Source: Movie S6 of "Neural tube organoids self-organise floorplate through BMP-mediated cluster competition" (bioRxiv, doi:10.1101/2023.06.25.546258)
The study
The authors grow neural tube organoids, each from a single mouse embryonic stem cell embedded in Matrigel, give them an 18-hour pulse of retinoic acid from Day 2, and study how cells expressing FOXA2, a floorplate transcription factor, become arranged without a notochord.

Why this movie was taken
It is part of the live imaging of FOXA2 in retinoic-acid-treated organoids. The cells (R1 line) carry a FOXA2-Venus fusion at the endogenous locus (green, reports FOXA2 protein) and an H2A-mCherry nuclear label. Only the green channel is shown here, in one panel; Movie S5 is the merged version. Each frame is a maximum-intensity z-projection of a light-sheet stack (3 µm steps), so objects at different depths can overlap. Stacks were taken every 15 min from Day 3, 6 h after retinoic acid removal; the movie is described as Day 3-5. Its exact length and playback interval are not stated, and the first and last frames show no clock or scale bar.

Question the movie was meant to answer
Where is FOXA2-Venus signal in the organoid, and do its brightness, distribution and position change over time?

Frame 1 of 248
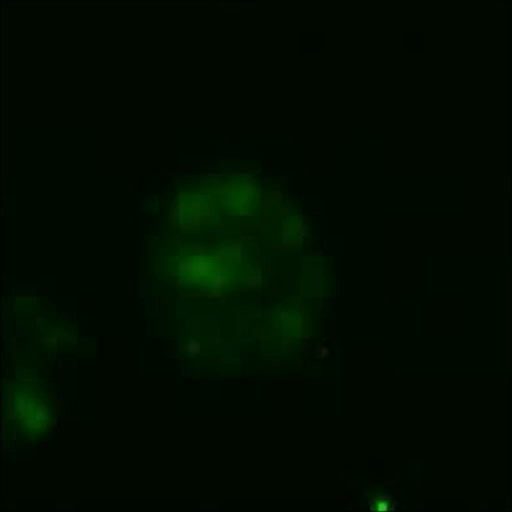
This organoid is a clone of one mouse embryonic stem cell, grown in Matrigel, where such cells typically build a polarised neuroepithelium around a lumen. In the embryo, Sonic hedgehog from the notochord switches on FOXA2 in the ventral midline; FOXA2 then promotes floorplate identity and Shh expression, making the floorplate a signalling source itself. Here there is no notochord, and every cell was bathed in the same retinoic acid pulse, so any regional pattern must come from the cells themselves. The experiment asks where FOXA2 appears and whether its domain is refined by cells changing expression, moving, dividing or dying.

At Day 3, six hours after retinoic acid removal, FOXA2-Venus protein is already present, but weakly and unevenly. Several dim patches are spread across the organoid, the strongest toward one side of its interior in projection, over a faint background that may include autofluorescence. Cells therefore differ in FOXA2 level, yet no single dominant pole has formed. The patches are probably cells or small groups, though the projection merges depths and cannot show whether the central one lies within the near or far wall. A neighbouring organoid, partly in view, also has a locally brighter region.

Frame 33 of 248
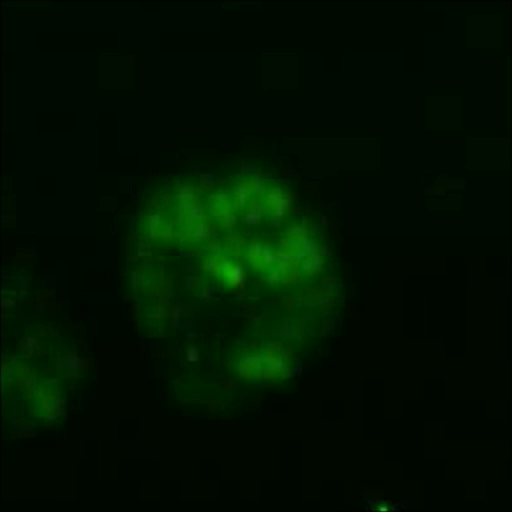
FOXA2 is now accumulating in many more cells, well after the retinoic acid was removed, so the pulse appears to have started a programme that continues without it. Over about six hours, FOXA2-Venus has risen from a few dim patches to numerous nucleus-sized ones, with most of the gain in the second half of the interval. The neighbouring organoid shows no comparable gain, which argues against a simple illumination change. FOXA2 is known to support its own transcription, so self-activation may contribute, and division of positive cells could also add to their number. A relay through Shh is less certain: in the mouse embryo, deleting Shh from the floorplate itself left floorplate size unchanged, although notochord was present there [PMC11501038].

The expression is scattered but biased: positive cells crowd one half of the organoid, a smaller group sits near the opposite edge, and dim tissue lies between them. The patches shift relative to one another, but cell movement, organoid rotation and new expression cannot be separated here. One compact, especially bright spot near the centre may be a high-expressing, rounded or dying cell, or overlapping nuclei.

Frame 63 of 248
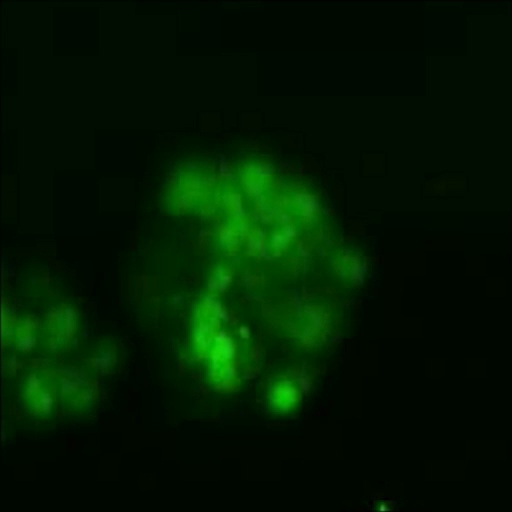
FOXA2 is still building up, but unevenly: some cells are pulling ahead while others stay low. FOXA2-Venus rises in both of the organoid's positive territories while one flank remains dim, so this is not a uniform brightening. The crowded half keeps a broad, moderate domain. The smaller group opposite gains positive cells early in the interval, then brightens sharply near the end, with a very bright rounded cell nearby. Such divergence would fit FOXA2 self-activation, possibly helped by Shh signalling, though neither is measured here.

In the last hour or so, the group changes from a row along the organoid's edge into a chain of positive cells reaching inward toward the crowded half, the first sign that the two territories may meet. This is fast enough to suggest cell rearrangement or tissue turning, but overlap in projection could produce part of it. The bright central spot persists as a nucleus-sized object through most of the interval and then lines up with this chain, making a high-expressing cell likelier than a dying one. The neighbouring organoid now also brightens in scattered nuclei, so it was probably a later starter. No single FOXA2 pole has formed yet.

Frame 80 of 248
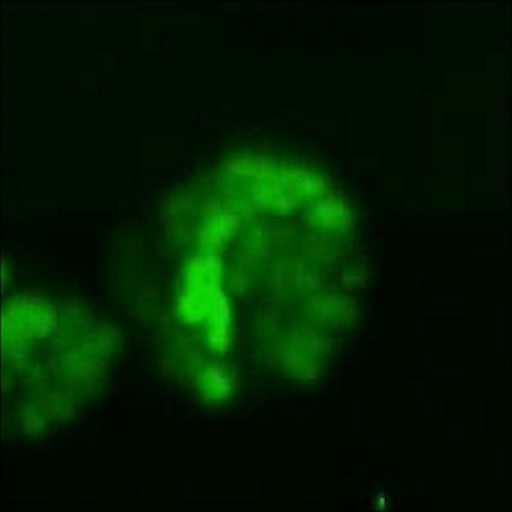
FOXA2-high cells are pulling further ahead of the rest while the organoid's FOXA2 territories shift by unequal amounts. At the start, a strand of positive cells briefly bridges the bright cluster and the broad domain opposite, then breaks into separate groups. The cluster's bright rounded neighbour travels about 36 degrees around the organoid's centre in projection. The broad domain drifts the same way by only about 14 degrees, while the cluster moves inward. A rigidly turning organoid would carry them equally, so some cells probably move relative to the others, although some in-plane or out-of-plane turning may still contribute.

Local change adds to this: nuclei in the cluster separate and regroup, and FOXA2-Venus in it rises to the highest level so far. The broad domain now concentrates along the organoid's edge, again nearly linked to the cluster by positive cells, leaving a dimmer interior. This could reflect sorting, new expression or turning that brings the wall edge-on. The neighbouring organoid keeps brightening too, so FOXA2 accumulation is shared, but neither organoid shows a single pole yet.

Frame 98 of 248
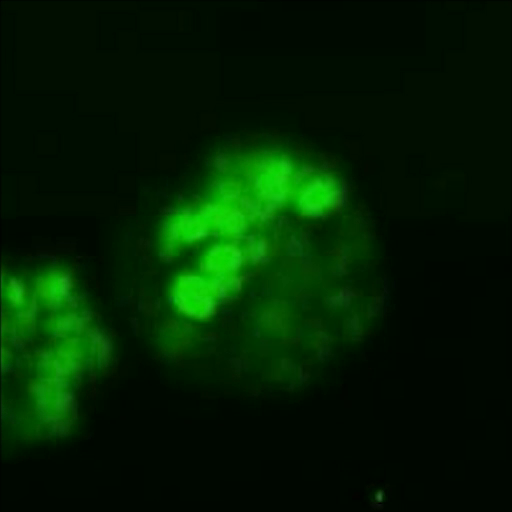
The organoid is now resolving its graded FOXA2 pattern into high and low cells: FOXA2-Venus climbs in the cluster and in discrete nuclei along the adjoining edge, while the moderate positive group on the far flank fades to scattered dim patches. This is the first sign of refinement by loss as well as gain. Low cells may be ceasing production and degrading or diluting the protein, which would fit self-activation coupled to inhibition of neighbours, though neither is measured. Cells turning to a deeper, dimmer position could mimic the loss.

The high cells also draw together. First the cluster compacts and the gap to its bright neighbour closes, then the edge group joins it, making one irregular territory across roughly half the organoid. Its free end moves inward while the edge group stays nearly in place, so simple in-plane rotation cannot explain this; rearrangement or out-of-plane turning could. The neighbouring organoid also resolves into brighter nuclei, but they remain scattered, so sharpening cell differences does not require gathering into one territory.

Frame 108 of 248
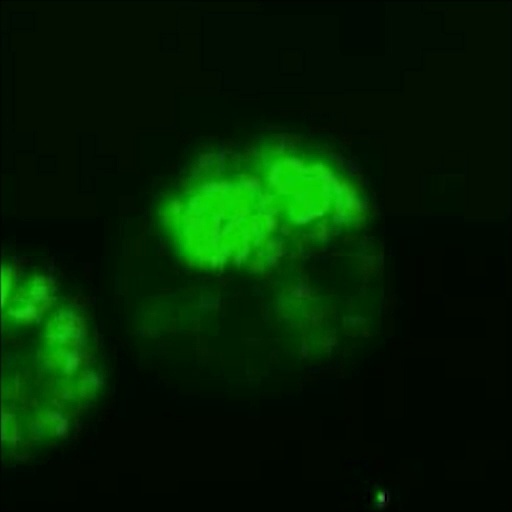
FOXA2-high cells are now gathering at one side of the organoid, the nearest thing yet to a single pole. The furrow between the two inner rows closes first and quickly, giving a compact mass. More slowly, the two bright nuclei at its far end draw together into a second dense lobe. The inner end of the territory retracts toward the others, leaving two adjoining lobes with mostly dim tissue opposite. Unequal movements between neighbours favour cell rearrangement, perhaps by differential adhesion or contraction, although out-of-plane turning could stack nuclei in projection.

FOXA2-Venus also stays high or rises inside the lobes, where near-saturated signal hides nuclear borders and exaggerates fusion. Residual weak patches persist opposite, so loss of FOXA2 there is incomplete. Midway, a moderately positive group bulges from the underside of the mass and is then drawn back in. A bright speck just beyond it, little more than half a nucleus wide, lasts well under an hour and is probably a cell fragment rather than a cell leaving and returning. The neighbouring organoid keeps bright nuclei spaced around its visible rim, with a dimmer centre compatible with a lumen, so it has not gathered them in the same way.

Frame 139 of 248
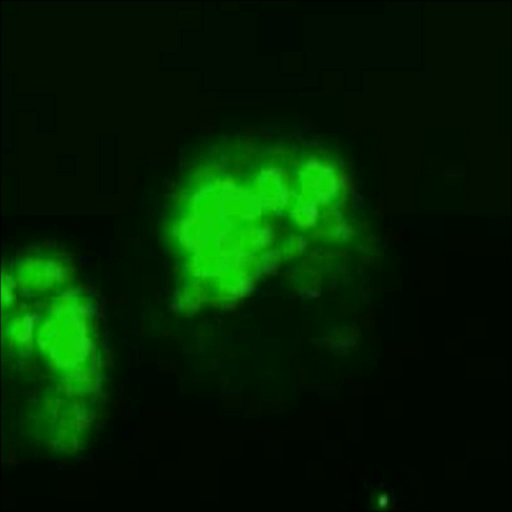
The organoid is keeping its FOXA2-high cells on one side while clearing FOXA2 from the other, so the pole holds even though its members rearrange. The two lobes merge early into one mass, which stretches into an oblique band. Later, one end loosens into rounded, separately visible bright cells still adjoining the main mass. Cohesion is therefore partial and reversible, as expected if cells exchange contacts rather than fuse into a fixed block, though tilting of the tissue could also open gaps in projection. The residual FOXA2-Venus patches opposite fade gradually to near background while the high cells stay bright, which supports continued loss of FOXA2 there, though cells turning deeper or joining the pole could contribute.

The neighbouring organoid now corrects my earlier contrast: its scattered rim nuclei brighten and a compact cluster forms by mid-interval and persists, as cells lower on the rim stay dimmer. It was probably later, not exempt from gathering. Two organoids without a notochord thus concentrate FOXA2 locally, which favours a self-organised process.

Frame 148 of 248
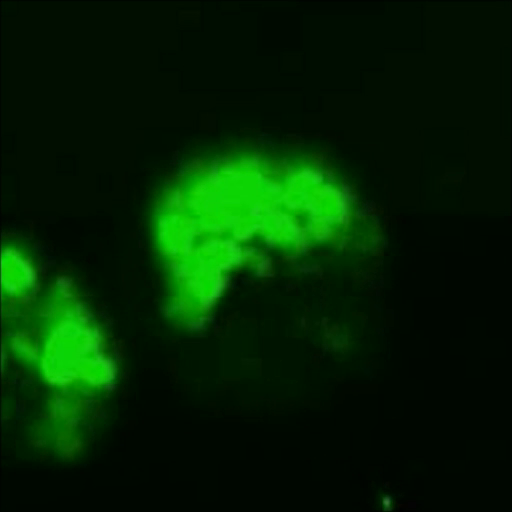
The organoid's FOXA2-high cells are closing ranks into one continuous curved domain, which supports the view that the earlier loosening was reversible. The bright cells that had separated at one end first resolve as individual nuclei around a shared gap. Positive nuclei then fill the space between them and the main mass, joining the two. At the other end, a moderately positive tip lengthens along the organoid's edge, leaving a concave inner border. This crescent would fit a patch of epithelial wall curving around a lumen and seen partly edge-on, so some of the change from band to arc may be tissue turning rather than cells changing places. The opposite side stays near background apart from a faint remnant, so the boundary between high and low cells holds while nuclei shift.

In the neighbouring organoid, the cluster I called persistent breaks up early into separate bright nuclei, then compacts again a little further along the rim. One bright cell remains apart. Gathering there also looks dynamic, probably through continued contact exchange or nuclear movement within the epithelium, though shifting overlap in projection could exaggerate it.

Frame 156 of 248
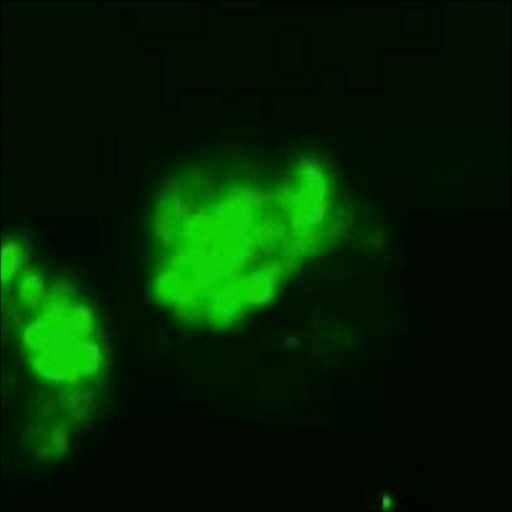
The organoid's FOXA2-high territory is changing from an arc to a broad patch without spreading into the FOXA2-low side. The crescent's concavity fills first: its lower arm rounds up and extends inward as a faint strand of positive tissue bridges toward the other arm. Nuclei then ring small gaps, which narrow to a slit, and the patch gains a fairly straight border. Late in the interval, FOXA2-Venus dims along the old outer edge while the interior stays bright. Such a fast shift suits a curved patch turning toward face-on view, or nuclei moving inward within the epithelium, better than new FOXA2 synthesis. The crescent was therefore a passing configuration or view.

Cohesion is still uneven. One moderately positive nucleus briefly stands apart at the far end, and an elongated bright group there ends up linked to the main mass only through dimmer tissue. The neighbouring organoid's cluster broadens and rounds up, with a few positive nuclei still outside it, so its gathering continues too.

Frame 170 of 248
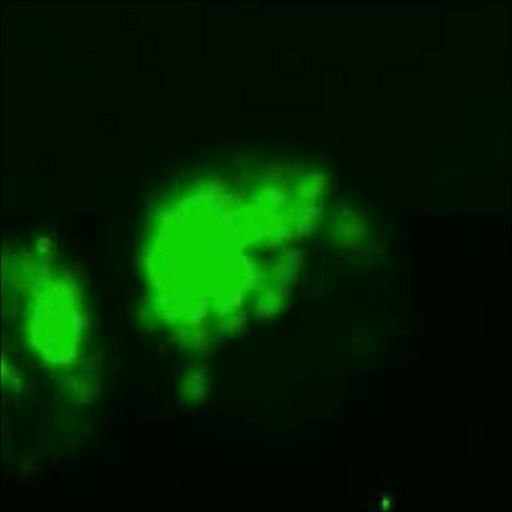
The organoid is packing most of its FOXA2-high cells into one dense core while a few positive cells stay outside it. The elongated group at the far end first rounds up and swings back against the main mass, as nuclei briefly ring small gaps; the gaps then close from the outer side. FOXA2-Venus returns early along the outer edge that had dimmed, so that dimming was probably nuclear displacement or tissue turning, not protein loss. By the end the core is near saturation, hiding its nuclei, with two looser arms flanking a cleft.

Two moderately positive cells now stand apart. One appears beyond the upper arm; the other emerges abruptly below the mass, elongated toward it and then rounder. They may be leaving, lagging or turning into view, so gathering is still incomplete, although the opposite side remains near background.

In the neighbouring organoid, the cluster narrows into a compact oval while the nuclei above it and low on the rim dim. This resembles the first organoid's earlier clearing, though some of these nuclei may have turned deeper.

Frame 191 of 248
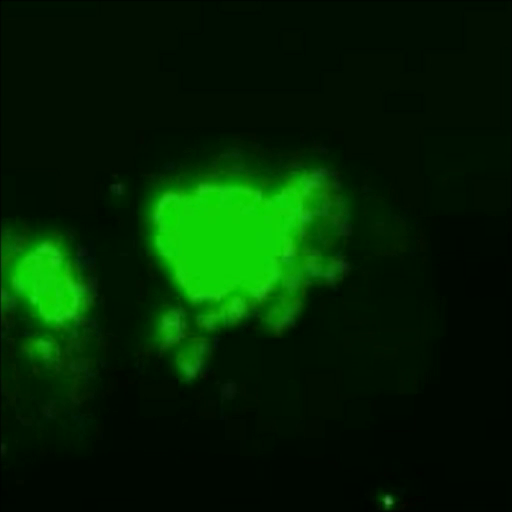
The organoid's FOXA2-high cells are consolidating by taking in neighbours at one end while positive cells separate at another. The cleft between the two arms fills early, and the lone cell beyond the upper arm meets that arm by mid-interval. Moderately positive nuclei then curve around a small gap there. Meanwhile, a dim bulge at the mass's lower corner draws away as a distinct cell. It ends beside the earlier lone cell, which stays apart most of the interval, then shifts toward the mass. Both keep FOXA2-Venus outside the core, so positive cells need not stay packed within it. Cell rearrangement probably contributes, though tissue turning could separate them in projection. The opposite side stays near background.

In the neighbouring organoid, a bright lobe joins the cluster from above, forming a V that closes into an oval. Its sudden appearance suits displacement or turning better than new synthesis, and weakens my comparison of the earlier dimming there with clearing. A low-rim positive nucleus ends just below the cluster, perhaps approaching it.

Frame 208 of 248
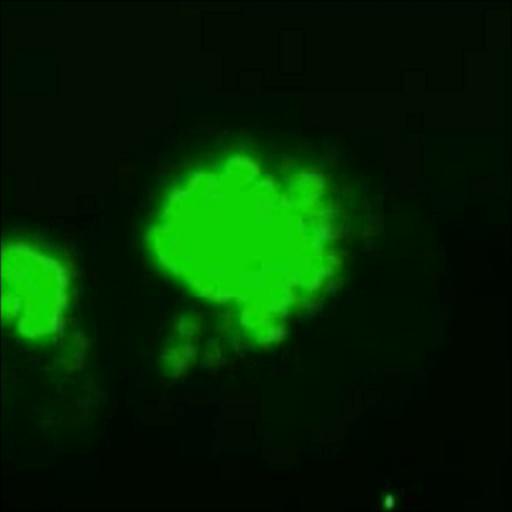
The organoid is drawing the moderate and high FOXA2 cells at its pole into a rounder, more continuous and larger domain, whose projected area grows by about a quarter. The mass first pushes a blunt lobe downward over the moderately positive chain, and a gap opens within its far side, shrinks to a small hole and closes. Two bright nuclei then stand out beyond a fresh cleft before rejoining. Such rapid opening and closing fits nuclei moving within a cohesive epithelium, or tissue turning, better than changes in FOXA2 synthesis. Saturation hides any further rise in the core.

The two lone cells meet the advancing lobe, then are left behind as it narrows to a stub, so contact alone did not incorporate them. Their FOXA2-Venus changes unequally: the upper body ends about a third dimmer, while the lower one dims and then largely recovers. This is weak evidence that cells outside the pole lose expression, because changing depth could do the same and the two may have exchanged places. The opposite side remains near background.

In the neighbouring organoid, the cluster curves around a notch. The low-rim nucleus I thought was approaching first separates, with bright specks that could be cell fragments, and ends dim beside the cluster.

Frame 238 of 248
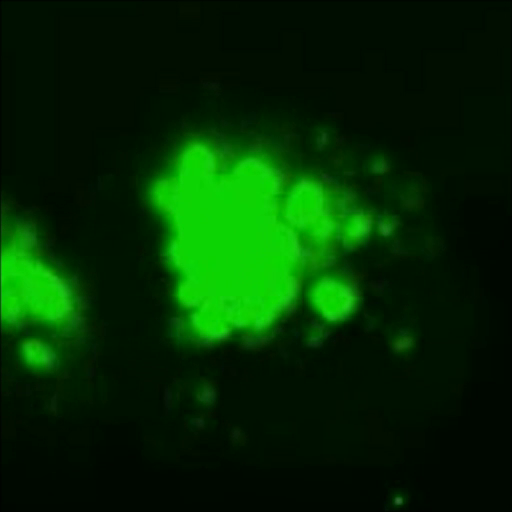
The organoid keeps its FOXA2-high core but is now losing cohesion at the margin, probably by shedding or losing cells. A bright cell parts from the upper flank early, and small, dim positive bodies then accumulate beyond it, on the side that had stayed near background. Later, rounded bright cells stand off the lower flank, and an arm of positive tissue is cut off from the core by a cleft. Many of the dim bodies look smaller than the nuclei seen earlier, which fits fragments of dying cells, on the tissue or shed into a lumen, better than new FOXA2 expression there. Live cells dispersing or turning into view remain possible.

The two stragglers also break into fainter specks, so my reading that they were simply losing expression now looks incomplete; death probably contributes. Within the core, a slit opens and closes, so nuclei still shift inside an otherwise coherent domain.

The neighbouring organoid's cluster likewise releases one rounded bright body late, so marginal detachment is shared.

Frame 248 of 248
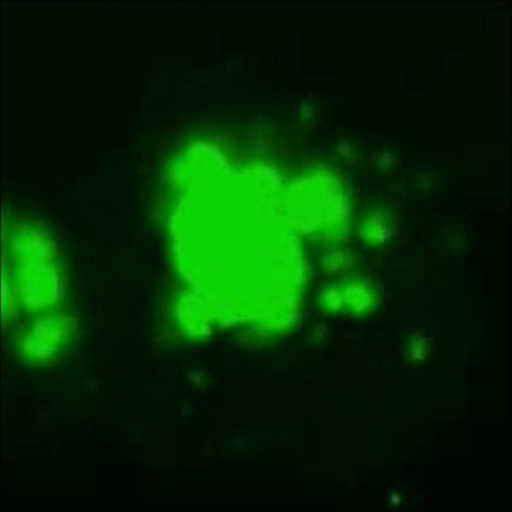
The organoid ends with one dominant FOXA2-high domain whose margin is both regaining and losing cells. The bright group on its upper flank broadens, then closes the cleft and rejoins the core, so the separation I read as lost cohesion was at least partly reversible. Below it, the detached rounded cell elongates, grows a smaller lobe and resolves into two unequal bright bodies, with a dimmer one nearby. Division is possible, but the unequal sizes and surrounding specks suggest a dying cell breaking up; overlapping nuclei separating would look similar. The dim bodies beyond persist without brightening, as expected of debris or failing cells rather than new FOXA2 expression.

The neighbouring organoid's released body enlarges and again borders its narrowing cluster, so it was not simply shed.

Across the movie, scattered weak FOXA2 became a bright, mostly one-sided domain. Selective gain, loss and rearrangement probably all contributed, though projection and saturation prevent weighing them.

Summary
In the embryo, notochord Sonic hedgehog induces FOXA2 in the floorplate. This organoid has no notochord, and its cells shared one retinoic acid pulse, yet they acquired unequal FOXA2. About one frame in five repeats the one before; the 199 distinct stacks, at 15 min each, span about 49.5 h, matching Day 3–5. FOXA2-Venus began weak and patchy (frame 1) and spread to many cells by frame 33 (about 6 h). By frame 80 (about 16 h) a bright cluster and an edge domain stood out among dimmer positive cells. The two joined by frame 93 (about 18 h) and gathered on one side while the opposite flank faded (frames 98–139, about 19–27 h). The pole passed through an arc at frame 148 (about 29 h) and became a dense mass by frame 191 (about 38 h), with gaps opening and closing as nuclei shifted or the tissue turned. Small positive bodies later gathered around it (from about frame 213, 42 h). The neighbouring organoid formed a cluster later. FOXA2 self-activation, sorting and Shh feedback could explain this, but none was measured, and floorplate-derived Shh is dispensable for floorplate size in the mouse embryo, where notochord is present [PMC11501038].

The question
The movie answers this largely. FOXA2-Venus brightness, distribution and position all clearly change. It begins as scattered weak patches (frame 1), becomes widespread but uneven (frames 33–80), and is mostly confined to one side by frame 148. A single dominant domain remains through frames 191–248, with a few separate positive bodies. Two territories merge (frames 63–108), and their unequal movements favour cells coming together over a rigid turn of the organoid. The opposite territory falls from moderate to near background between frames 80 and 139. In the companion merged movie its H2A signal barely changes, so nuclei remain there and FOXA2 loss accompanies the gathering. What remains unresolved is the mechanism. Projection hides depth and some tissue turning, and saturation hides late changes in level. Without tracked nuclei, the shares of migration, switching, division and death cannot be weighed.

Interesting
1. Moderate FOXA2 opposite the future pole is transient (frames 80–139), while the bright territories merge. In the organoid of Movie S4, separate clusters instead stay apart and one fades almost completely in place, so loss does not require merging. Early expression may be reversible. I am fairly confident that regional signal falls, less that individual cells switch off. Tracking nuclei in 3D with H2A-mCherry, with and without Smoothened inhibition, would test this and any Shh role.

2. From frame 148 to 248 the organoid's projected outline roughly doubles, and the FOXA2-high domain also grows, by about 1.6 times, staying near a fifth to a quarter of the outline. Chick floorplate cells proliferate little, and FOXA2 restrains mTOR there [PMC6773814], so the growth may mean that these cells still divide, recruit neighbours or spread. Confidence is moderate for the growth and low for its cause, because haze and saturation enlarge bright areas. Segmented volumes and EdU labelling would test it.

3. Small positive bodies accumulate around the domain late, many only about 0.7 of a nucleus wide, and one rounded cell becomes two unequal bodies (frames 238–248). Dense H2A beside the fragmenting stragglers in the merged movie also fits death. Death or extrusion may remove misplaced FOXA2-positive cells, although imaging stress or division could contribute. Confidence is moderate for debris and low for a patterning role. A live caspase reporter, unimaged controls and caspase inhibition would separate these.

